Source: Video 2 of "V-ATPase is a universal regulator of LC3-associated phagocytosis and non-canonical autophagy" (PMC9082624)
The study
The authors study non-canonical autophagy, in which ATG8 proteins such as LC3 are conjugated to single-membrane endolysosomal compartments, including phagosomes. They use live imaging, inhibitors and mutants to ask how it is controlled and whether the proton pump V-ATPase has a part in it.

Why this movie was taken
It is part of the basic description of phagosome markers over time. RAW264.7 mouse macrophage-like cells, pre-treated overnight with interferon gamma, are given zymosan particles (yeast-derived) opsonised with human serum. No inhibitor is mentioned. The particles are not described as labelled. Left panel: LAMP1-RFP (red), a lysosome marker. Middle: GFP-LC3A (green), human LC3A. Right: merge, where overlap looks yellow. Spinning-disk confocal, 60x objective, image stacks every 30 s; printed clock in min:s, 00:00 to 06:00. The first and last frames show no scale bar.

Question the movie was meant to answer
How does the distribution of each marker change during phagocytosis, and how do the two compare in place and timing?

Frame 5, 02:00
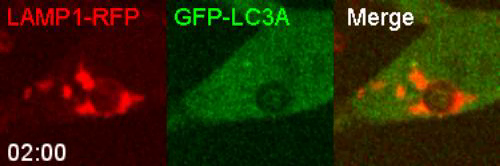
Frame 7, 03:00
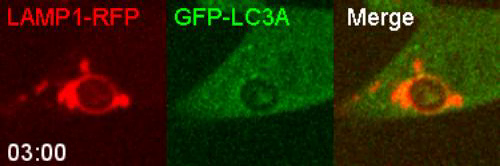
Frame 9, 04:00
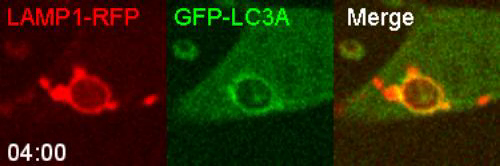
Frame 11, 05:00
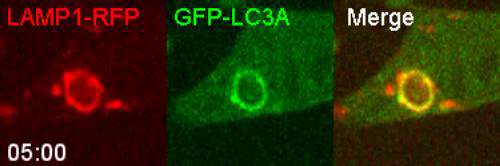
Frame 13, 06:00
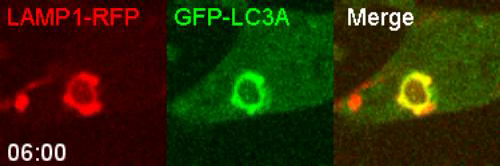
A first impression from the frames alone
The big LC3A step coincides with loss of docked lysosomes, not with first LAMP1 delivery. Seen: a continuous LAMP1 ring exists from 02:30, yet LC3A stays weak through 04:00 while three lysosomal masses remain attached as discrete lumps. Between 04:00 and 04:30 the stalk and knob vanish, the blunt-end mass shrinks, the LAMP1 rim thickens and LC3A goes from a modest to a strong ring. Inference: the 1 to 1.5 min lag may partly be the wait between limited fusion, which leaks LAMP1 into the rim, and full merging, which delivers enough V-ATPase or changes the lumen enough to drive conjugation. Alternatively, conjugation follows its own clock and the coincidence is chance or a focal shift in one phagosome.

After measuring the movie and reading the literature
LC3 ramps up before attached lysosomes are gone
In the one macrophage phagosome filmed, LC3 starts to coat the eaten particle about a minute before attached lysosomes disappear from view and then climbs fairly steadily, so the movie does not show that lysosome merging sets off LC3.

The claim would need a content-mixing dye, tagged V-ATPase and many phagosomes. None is available: this is one phagosome sampled every 30 s, with the lysosome channel saturated. The one test that could be run, LC3 gain against change in docked lysosome area, found no significant link (r -0.24 to -0.46, p 0.13-0.33). With 6-8 intervals it is weak evidence either way.

A macrophage that engulfs an opsonised yeast particle brings lysosomes to the new phagosome and then coats it with LC3. The first reader noticed that LC3 brightened most when attached lysosomes vanished, and wondered whether full merging supplied what conjugation needs.

Part of this is in the pixels. Between 04:00 and 04:30 the stalk and knob disappear, the left mass shrinks, the LAMP1 rim brightens, and LC3 goes from 1.51 to 2.16 times cytosol, its largest gain. That one interval of six holds 25-29% of the rise, and rim sectors that had carried lumps gain more than bare ones. These points favour the reader.

Against it, LC3 exceeds cytosol at 03:30 and is a ring at 04:00, with lumps still docked. The rise from 03:00 to 06:00 is close to linear (R2 0.98-0.99). LAMP1 in the rim also rises smoothly, and the knob shrinks from 03:00. Lumps re-form by 06:00 while LC3 climbs. Some disappearance looks like departure rather than merging.

The Rab7 movie, an imperfect analogue of one phagosome, gives the opposite sign during its LC3 rise (r +0.86), although docked Rab7 is lower by the end. The entosis movie cannot test the claim.

Fig. 1b shows the same cell: its LC3 arrow is at movie 04:00, before the loss, and at movie 03:30 it shows one looped mass rather than discrete lumps. Lump shape probably depends on plane or projection (inference). The paper reports the LAMP1-then-LC3 order in ten phagosomes and infers fusion first. A reviewer's question on lysosomal delivery of V-ATPase was answered by discussion only, and the model figure does not draw fusion. A later study in the same cell type sees V0 acquired on organelle contact.

Seen: LAMP1 order, LC3 ramp, lump rearrangement in one phagosome. Untested: merging, detachment, or any cause. A gradual ramp with a coincidental rearrangement is likeliest (about 70%); acceleration by merging remains possible (about 10%).

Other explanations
1. Merging of docked lysosomes accelerates conjugation (the reader's inference), about 0.12. FOR: largest gain, thicker LAMP1 rim and larger docked-sector gain together. AGAINST: LC3 starts earlier; lumps re-form while LC3 rises; p 0.13-0.33; no match in the Rab7 analogue.
2. Focus or plane change makes both changes, about 0.10. FOR: Fig. 1b (same cell) at its 02:00 = movie 03:30 shows one looped mass where the movie shows separate lumps. AGAINST: phagosome area 953 to 986 px2 and cytosolic LC3 92 to 88 barely change, and LC3 keeps rising.
3. LC3 drives detachment or resolution of the lumps, about 0.08. FOR: LC3 ring precedes the loss; the knob region is LC3-positive at 04:00 and an LC3-positive LAMP1 body lies to the right at 04:30. AGAINST: a LAMP1 body with little LC3 already lay further right (x = 150) at 04:00 and may have moved to x = 128; identity is not trackable at 30 s.

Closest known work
PMC13155314 (nearest outside the source; opened in passages): RAB5c in LAP, RAW264.7 cells with opsonised zymosan; V0-a3-EGFP is acquired on contact between V0-positive organelles and the phagosome, and this needs RAB5c, which LC3 conjugation also needs. Same: organelle contact supplies V-ATPase before LC3. Differs: no alignment of LC3 rate to lysosome collapse in the passages read.
PMC9082624 (source; opened in passages): LAMP1 before LC3; no docked-body analysis.
PMC13143211 (opened in passages): Dictyostelium Rab7/V-ATPase vesicles dock and fuse with phagosomes in sequence; no LC3 analysis in the passages read.
PMC11361636 (review; opened in passages): conflicting reports on whether conjugation speeds or slows lysosome fusion.
PMC9604538 (review; opened in passages): V-ATPase-ATG16L1 axis, LC3 mostly as promoter of fusion.
PMC8186482 (not opened, abstract only): kiss-and-run versus full fusion.
Left as new: only the proposed timing link, which this movie does not support.

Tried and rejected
A first ellipse fit to the rim mis-located the phagosome from 04:30 on and was discarded for a traced ridge. Circle fits in Video 1 failed at frames 6-8. LAMP1 mass balance between lumps and rim is inconclusive because of saturation. Right-knob tracking from 04:00 to 04:30 is ambiguous. The permutation test of LC3 gain against docked-area change gave no significant link, with low power. Global brightness change is unlikely: cytosol and background are flat. Ten searches were used; none surfaced a paper aligning LC3 rate with docked-lysosome collapse.

